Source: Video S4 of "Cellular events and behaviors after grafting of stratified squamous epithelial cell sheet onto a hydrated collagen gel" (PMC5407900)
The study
The authors grow normal human epidermal keratinocytes (NHEK) into stratified sheets on temperature-responsive inserts, release them by cooling, place them on a type I collagen gel as a model wound bed, and follow the sheets by time-lapse imaging and antibody staining of sections.

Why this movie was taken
It is the latest of the time windows filmed for sheets on collagen gel; separate movies cover earlier days. The caption does not mention fibroblasts in the gel, which are named only for other movies, so this is taken to be plain collagen gel. Single-panel phase-contrast microscopy, with no fluorescent marker; colours and brightness do not report any protein. The caption gives 5–7 days after grafting. Frame interval and scale are not stated, and no clock or scale bar is visible in the frames checked. Many of the file's frames are repeats (about 98 of 288 are distinct). Black side bars are not part of the image.

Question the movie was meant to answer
How do the sheet and its cells behave on the gel between days 5 and 7, and do the shape, extent or position of the sheet change?

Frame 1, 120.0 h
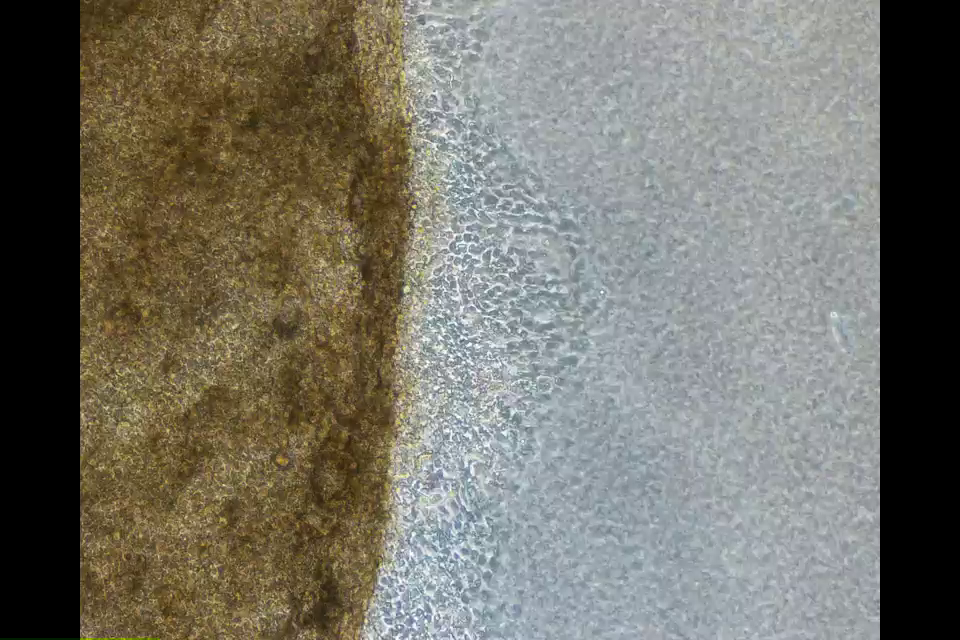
The graft is a stratified sheet of human epidermal keratinocytes lying on type I collagen gel, which stands in for a wound bed. In such sheets, basal keratinocytes generally hold the substrate through integrins and supply new cells, while the layers above differentiate and flatten. At a free edge, as in wound re-epithelialization, basal-type cells can crawl onto bare matrix while staying joined to their neighbours. The movie asks whether this margin still advances, holds or retracts between days 5 and 7.

At day 5 the graft already has two zones. The original sheet is so thick that it blocks most of the light, and its rim is darker still, probably because the edge has contracted, thickened or curled. Beyond it, a thin apron of keratinocytes covers the gel, probably the product of earlier outward migration, perhaps with proliferation. Its cells are small and crowded beside the sheet, but larger, flatter and partly elongated toward the front, as expected of spreading cells under less crowding. The front is uneven: one broad tongue of cells leads, still contiguous, so the cells seem to have moved collectively. The gel ahead is essentially free of cells. One frame cannot show whether the front is still moving.

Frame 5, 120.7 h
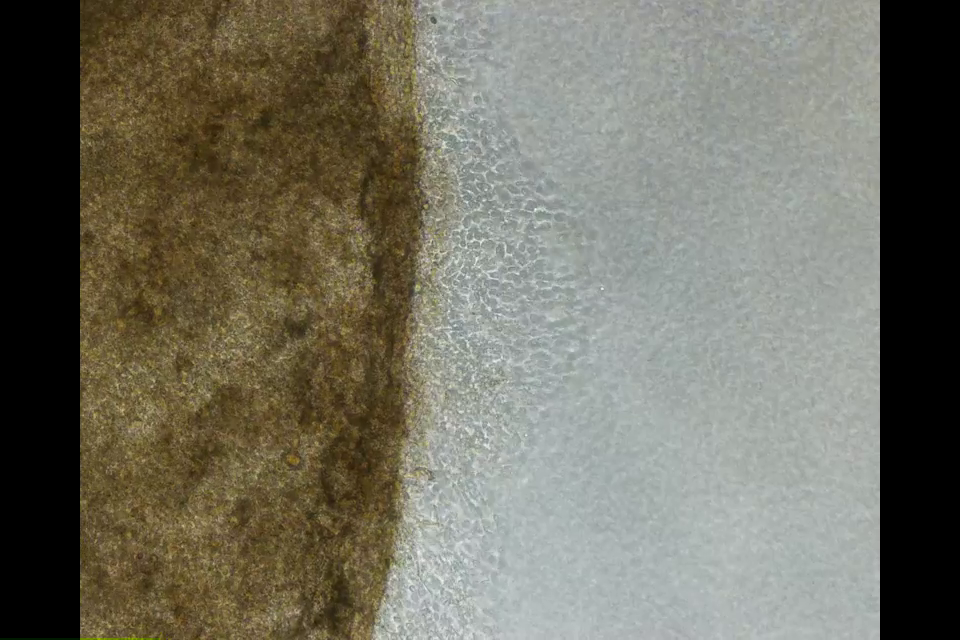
The thick graft is shifting outward as a connected piece, and the tissue ahead of it is being crowded. Marks well inside the sheet move toward the bare gel slightly more than the rim does, by roughly a tenth, which argues against uncurling of the rim and suggests mild compaction from behind. Apron cells beside the sheet keep pace with the rim, those midway along the tongue move somewhat less, and those at its tip gain only about a quarter of that ground. The covered strip between rim and front therefore narrows.

This ordering is easier to explain if spreading within the sheet pushes on a slower front, although keratinocytes throughout the basal layer could also be pulling on collagen through integrins. The gel's texture and a speck near the front shift slightly the other way, so stage drift does not produce the advance. The cell outlines fade early with a general loss of contrast, so this is not evidence of flattening. The front remains contiguous, with no clear detached cells.

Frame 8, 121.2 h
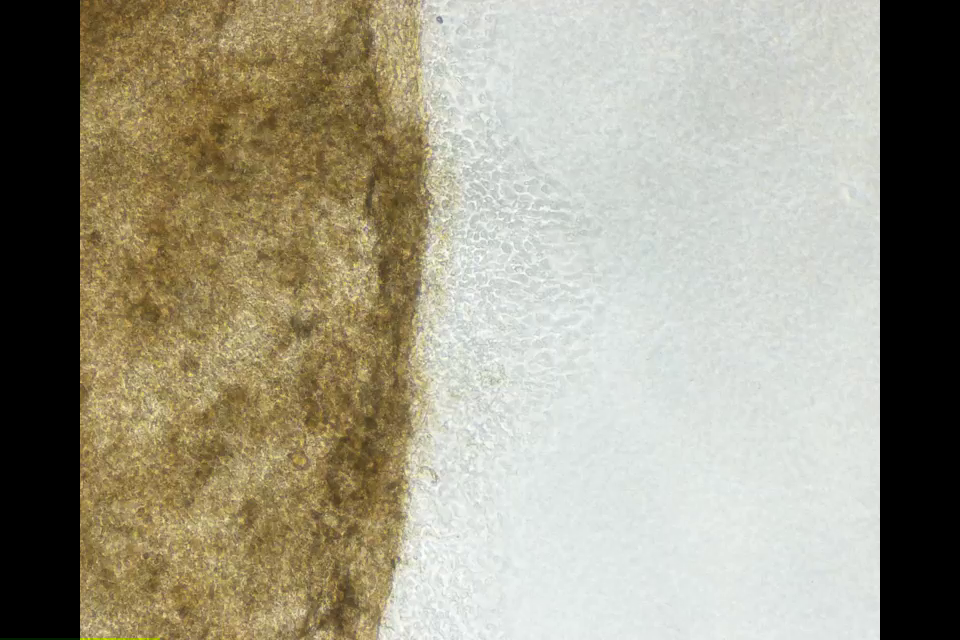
The graft keeps moving outward as a connected tissue. Its rim, interior marks and a small dark body among the apron cells beside the rim all shift slightly toward the bare gel, with almost no sideways displacement. Marks farther inside move slightly more than the rim, so the sheet is being gently compacted rather than stretched, and curling of the rim alone would not explain the motion.

The apron stays continuous, but its cells still do not advance equally: those nearer the rim keep up with the sheet, while those at the tip of the tongue gain only a small fraction of that ground. The crowding suggested earlier therefore continues. A front that lags behind its sheet is not obviously towing it, so spreading of the tissue behind probably contributes, though traction by submarginal cells could do so too. The gel's texture stays nearly in place, so stage drift does not explain the advance. Sheet and gel brighten together, so the lighter graft is not evidence of thinning.

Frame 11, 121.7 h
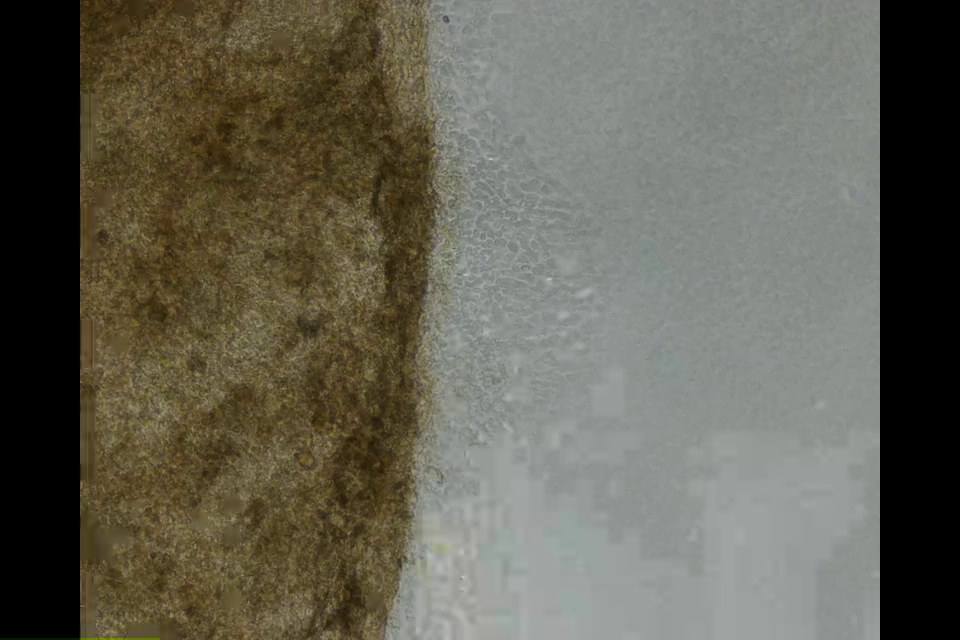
The graft is still sliding outward as one connected piece. Its rim, marks deep in the sheet and the dark body beside the rim all shift toward the bare gel by nearly the same small amount, with the deep marks again slightly ahead, so stretching finds no support here and mild compaction continues. Cell–cell junctions, probably desmosomes and adherens junctions, could hold the layers together while basal cells pull on collagen through integrins, and spreading from behind could add a push.

Apron cells from the rim to about halfway along the tongue move with the sheet. The tip of the tongue and the gel ahead look unmoved, but compression has carried that part of the picture over from before, so this interval tests neither the front's advance nor stage drift. Bright patches among the tip cells come from the same compression and do not show rounding. The apparent loss of the lower apron has that cause too, and is not evidence of retraction.

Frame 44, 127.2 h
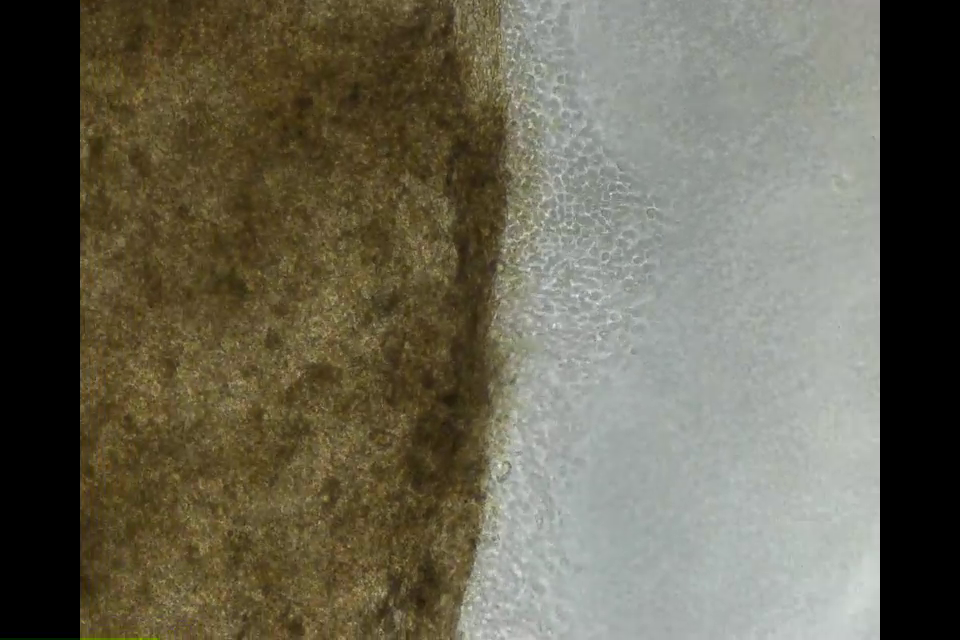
The whole graft is advancing outward as one tissue, at a fairly steady pace of about one apron-cell width per hour. The rim, marks deep in the sheet and the small body beside the rim gain similar ground toward bare gel, and cells of the leading tongue now keep up with them, so the earlier crowding does not continue. The sheet also begins to slip along its margin, somewhat more deep inside than at the rim, while the tongue slips no more than the gel itself. Some shear has therefore appeared between sheet and apron, probably because apron cells grip collagen through integrins and resist being carried sideways.

The gel's texture and a faint mark on it stay almost in place, so neither stage drift nor an outward flow of the visible gel explains the advance. A brief slowing near 125 h is shared by the gel, so it is a small stage shift rather than a pause. Traction by apron cells and a push from the sheet beyond the field both remain possible.

Tongue cells now look compact and polygonal almost to the front, perhaps less elongated, but sharper contrast contributes. The lower apron is visible again, confirming it had not retracted.

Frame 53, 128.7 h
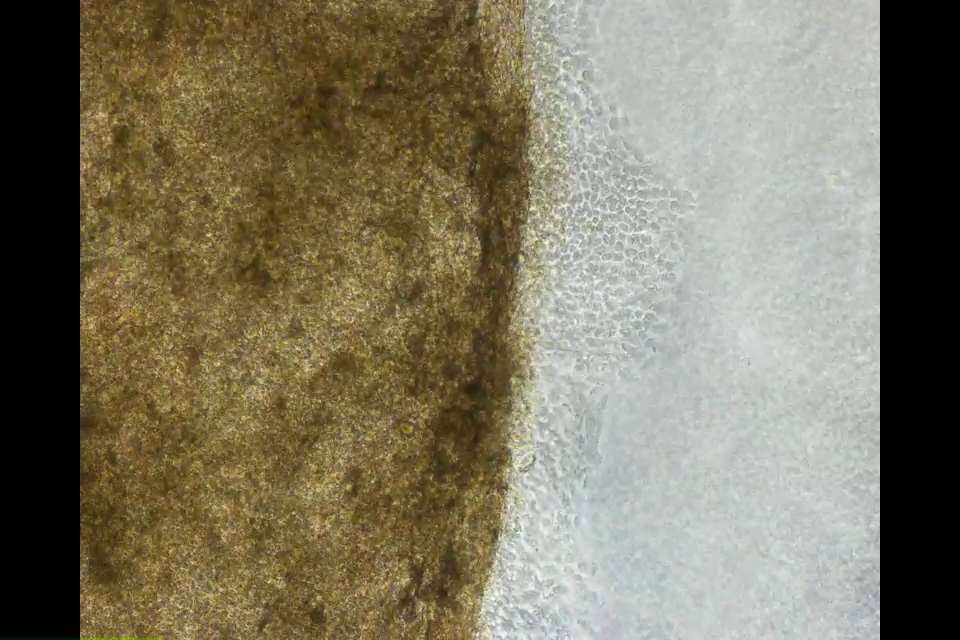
The graft keeps advancing without a visible pause, and its leading tongue is becoming more pointed. The rim, interior marks and small body beside the rim move outward together, with no stretching in that direction. The sheet also slips along its margin, most strongly deep inside and less at the rim, while the tongue and lower apron shift sideways only about as much as the gel. The tissue is therefore shearing slightly along its margin while it travels. The gel's texture barely moves outward, which rules out stage drift as the source of the advance.

Most tongue cells keep pace with the rim, but at the tip a narrow file of cells now reaches slightly farther, still joined to those behind. This may be the start of a leader-led finger: in other epithelia, front cells extend lamellipodia and pull followers through cadherin junctions. No protrusions are resolved here, so that remains a guess. Behind the tip, cells stay compact and polygonal, as expected of a cohesive epithelium. The lower apron also gains ground, so the advance is not confined to the tongue. General brightening, rather than thinning, probably explains the lighter sheet.

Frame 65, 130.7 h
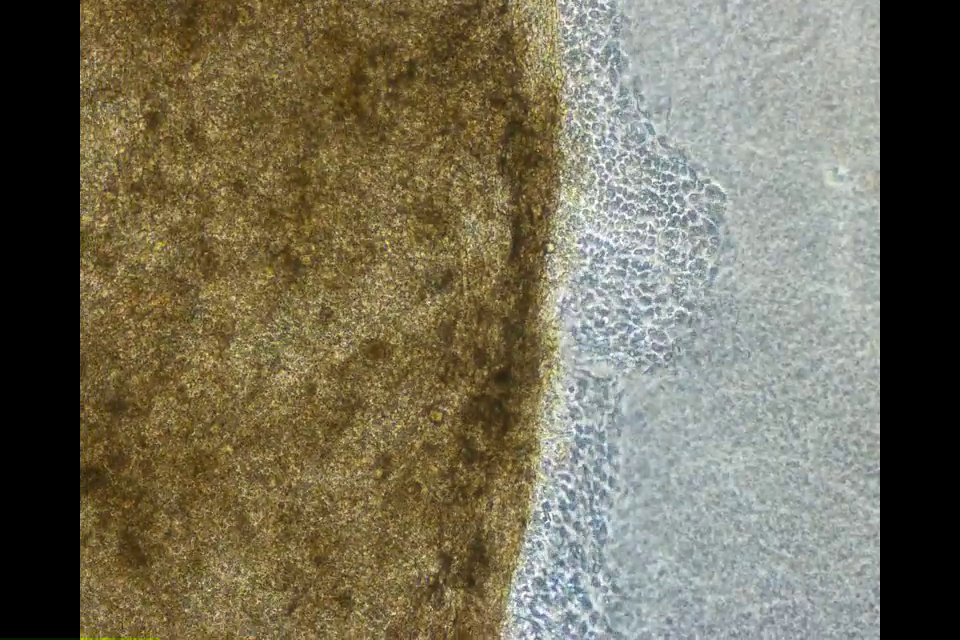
The whole graft is still advancing, carrying its apron outward at a steady pace. The rim, marks deep in the sheet and the tongue's front gain about the same outward ground, so there is no visible stretching or crowding in that direction. The slip along the margin is not shared: it is largest deep in the sheet, smaller at the rim, and in the tongue no greater than in the gel. Integrin grip on collagen probably keeps the apron on a straighter course while junctions absorb the shear. The gel's texture hardly moves outward, so this is real tissue motion.

The tongue's tip is now blunt: the narrow leading file no longer stands out, and a broad row of joined cells occupies the front. The finger suggested earlier has therefore not developed; neighbours probably caught up, keeping traction shared across several cells. A notch and pale seam now separate the tongue more clearly from the lower apron, which also advances, perhaps reflecting uneven local pull.

A small round refractile body sits at the rim, as it has since the start, and is carried with it. It may be a rounded or dying keratinocyte, or lodged debris. The cells' stronger outlines came with an early contrast change, so they do not show thickening.

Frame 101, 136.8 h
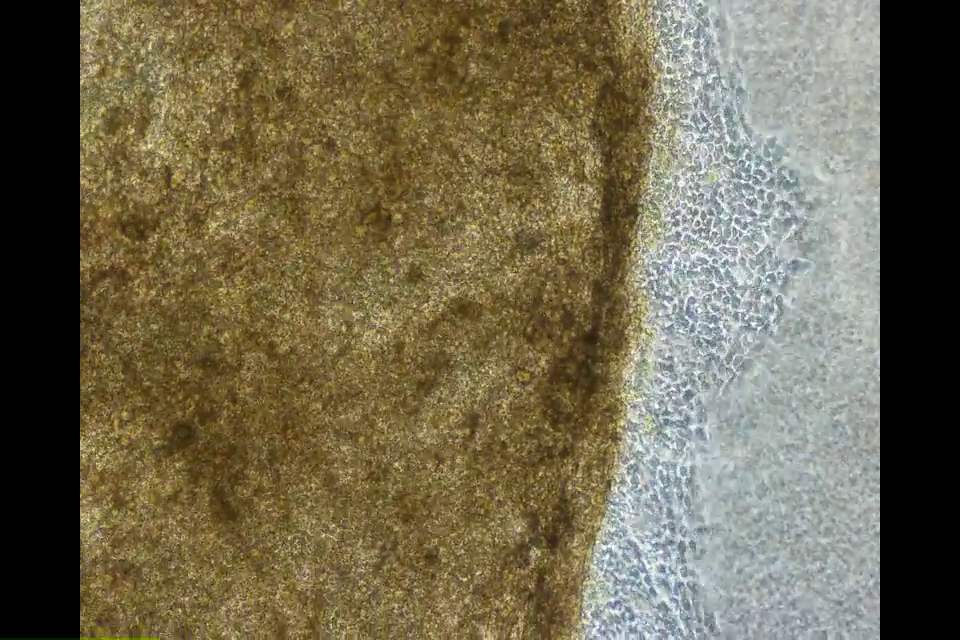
The graft continues outward at a steady pace, while the sideways slip spreads evenly through the thick sheet but still does not reach the apron. The rim, interior marks and ring-shaped body come to share the same displacement, including a clear component along the margin, so the shear seen inside the sheet fades. The apron gains nearly the same outward ground, yet its tongue and the notch beside it shift sideways no more than the gel does. The shear is now concentrated in tissue near the rim, which must accommodate it, probably through cell rearrangement or deformation. Apron cells probably keep their own integrin grip on collagen while junctions couple them to the sheet.

The gel's texture and its mark stay almost in place outward, so stage drift again explains the advance poorly. The pale seam has largely filled and the notch is shallower, probably because neighbouring keratinocytes moved in, perhaps helped by division. The front is more uneven but contiguous, with no sustained leader finger. The refractile body travels with the rim for most of the interval, then is no longer clear, leaving its fate unknown.

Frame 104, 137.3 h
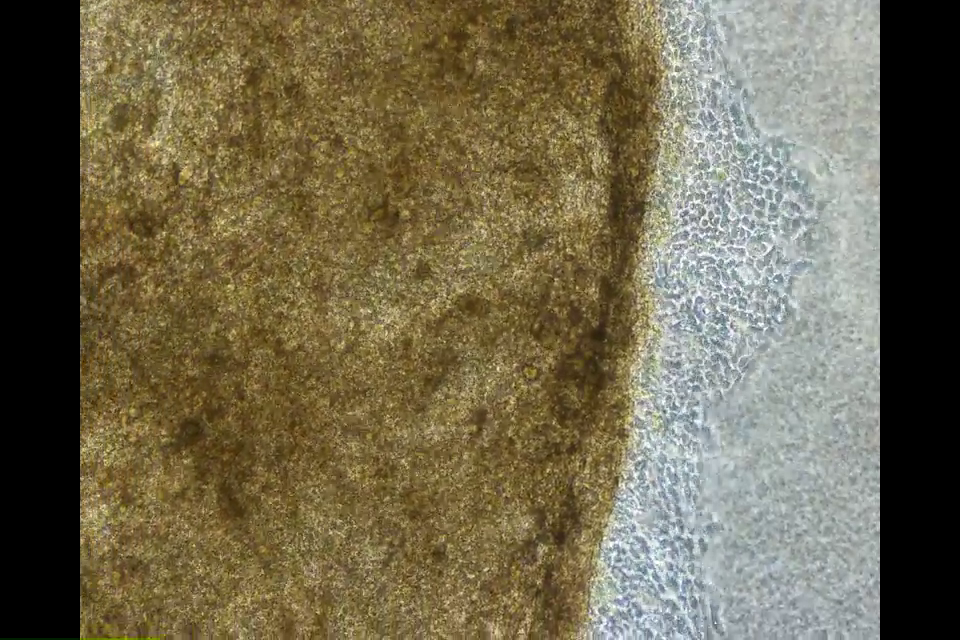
The keratinocyte graft is still gliding over the collagen as one connected tissue, with no sign of slowing. The rim, the ring-shaped body and marks deep in the sheet all move toward bare gel by nearly the same small amount. A small bright body in the apron and most of the tongue's front gain similar ground, so the apron keeps its width and the cells are neither visibly crowding nor thinning out. The faint mark on the gel stays almost in place as the tongue closes on it, favouring tissue motion over stage drift.

The shear proposed earlier persists even in this short interval: sheet and rim slip along the margin by about the same amount, whereas cells near the tongue's front hardly slip at all. The cell that stood out from the tongue's flank is now less prominent as the front beside it fills out. Such brief leads probably even out because junctions share load among neighbours pulling through integrins, although a push from the sheet behind remains possible.

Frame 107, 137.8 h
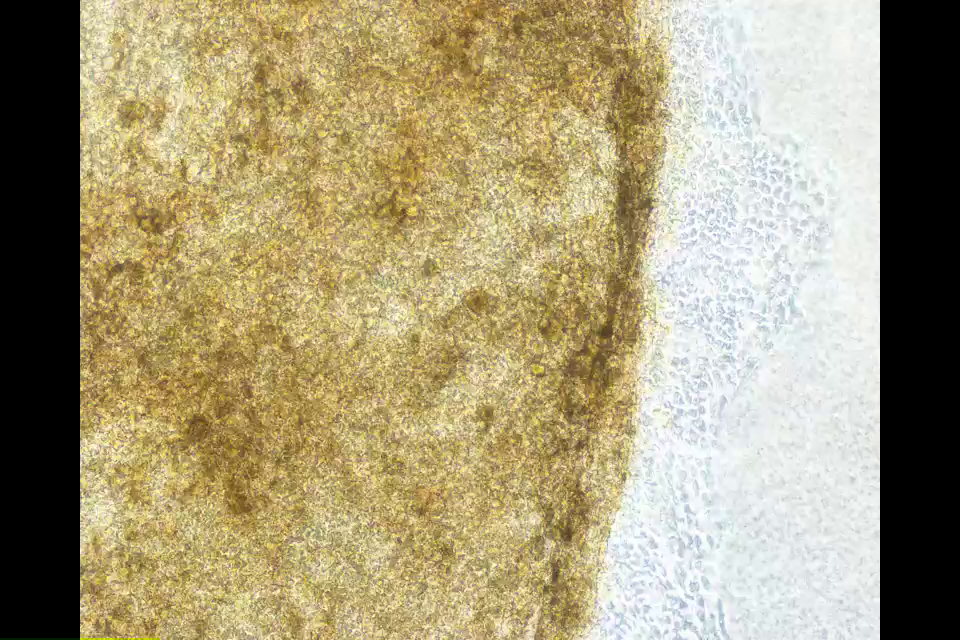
The keratinocyte graft keeps gliding over the collagen as one connected tissue, without pausing or retracting. The rim, the ring-shaped body and marks deep in the sheet all shift toward bare gel by a similar small amount, with a slight slip along the margin that the front of the tongue again does not share. The tongue and lower apron also gain a little ground, so the apron keeps roughly its width, with no clear sign of stretching or crowding. This fits front cells pulling through integrins while junctions couple them to the thick sheet, though a push from tissue outside the field would look much the same.

The tongue's front remains broad and contiguous, with no separated leader cell, but cell outlines are too faint to judge rearrangement or protrusions. The faint mark is lost in the glare, yet the gel's fine texture can still be matched and has hardly moved outward, so stage drift remains a poor explanation. Sheet and bare gel brighten together, so the lighter graft is not evidence that its layers have thinned or shed.

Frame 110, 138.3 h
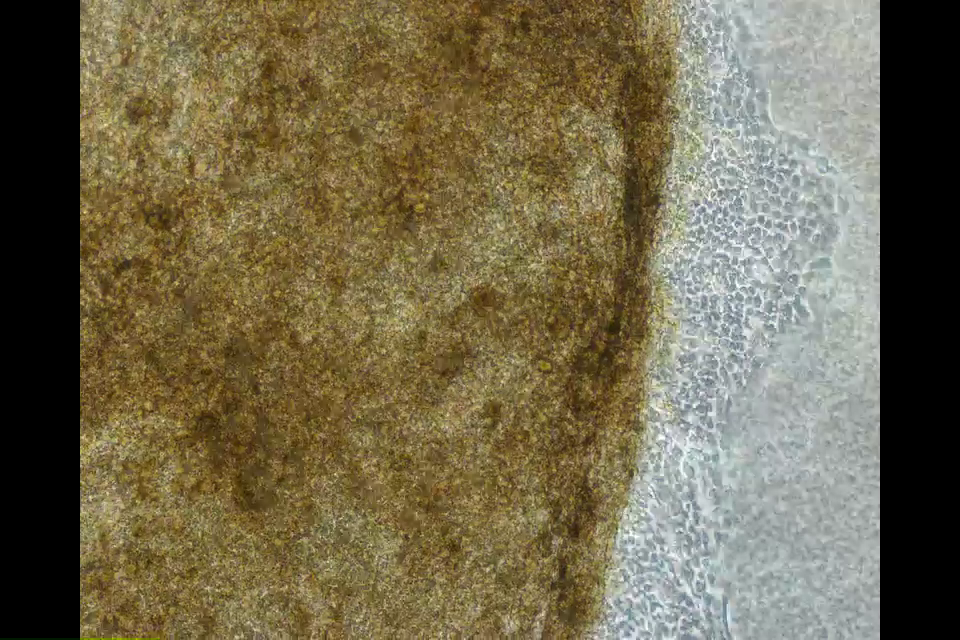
The keratinocyte graft is still advancing over the collagen as one connected tissue, with no pause or retraction. The ring-shaped body, the rim and marks deep in the sheet all move a similar small distance toward bare gel, with the same slight slip along the margin. The tongue and lower apron gain roughly matching ground, so there is no clear stretching or crowding.

With cell outlines legible again, most tongue cells are compact and polygonal, closely joined almost to the front, which supports collective movement over scattering. A thin, smooth border lies just beyond the tongue's cell bodies. It may be flattened lamellae of front cells gripping collagen through integrins, though a phase halo could look similar. Beside the lower apron's edge, some cells look elongated along the margin; in other epithelia, such edges can carry shared actomyosin tension, but that is a guess here. Sheet and gel darken together, so the graft has not visibly thickened.

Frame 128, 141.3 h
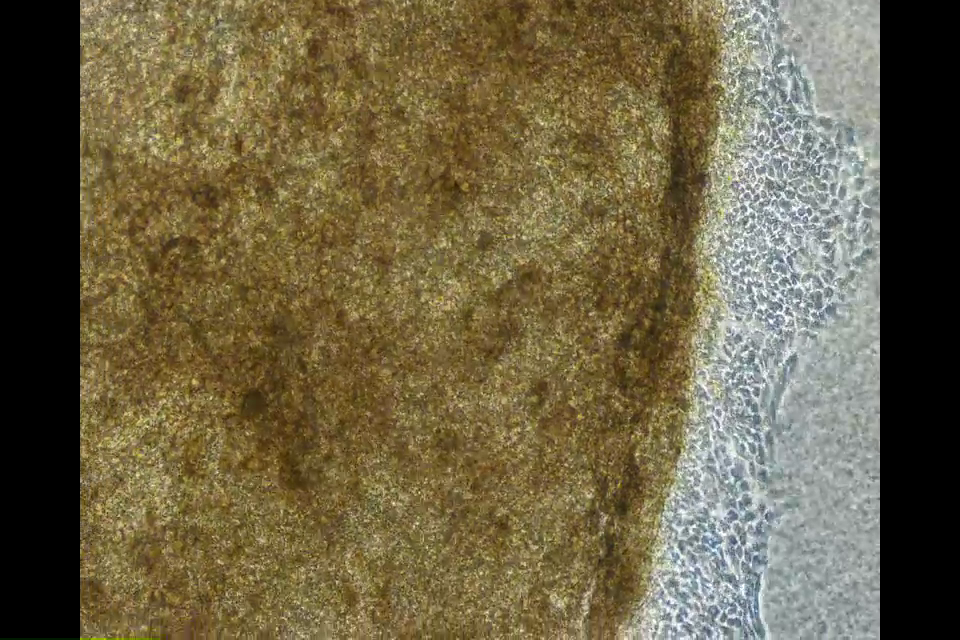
The keratinocyte graft keeps gliding over the collagen without a pause, as a thick sheet and thin apron that advance together. Marks deep in the sheet move toward bare gel by nearly the same amount as the rim, with a smaller slip along the margin, so there is no clear stretching. Most of the apron's edge gains similar ground, again arguing against crowding. The ring-shaped body travels with the sheet, then becomes hard to make out; a focus change could explain this as well as shedding.

At the tongue's tip, cells now look looser and more elongated than the compact polygonal cells behind them. They are probably spreading and gripping collagen through integrins while junctions hold them to their followers, although contrast has also risen. The smooth border of the lower apron persists beside elongated cells, consistent with the shared edge tension suggested earlier but not proof of it. The tip has nearly left the field, so its further advance will be hard to measure.

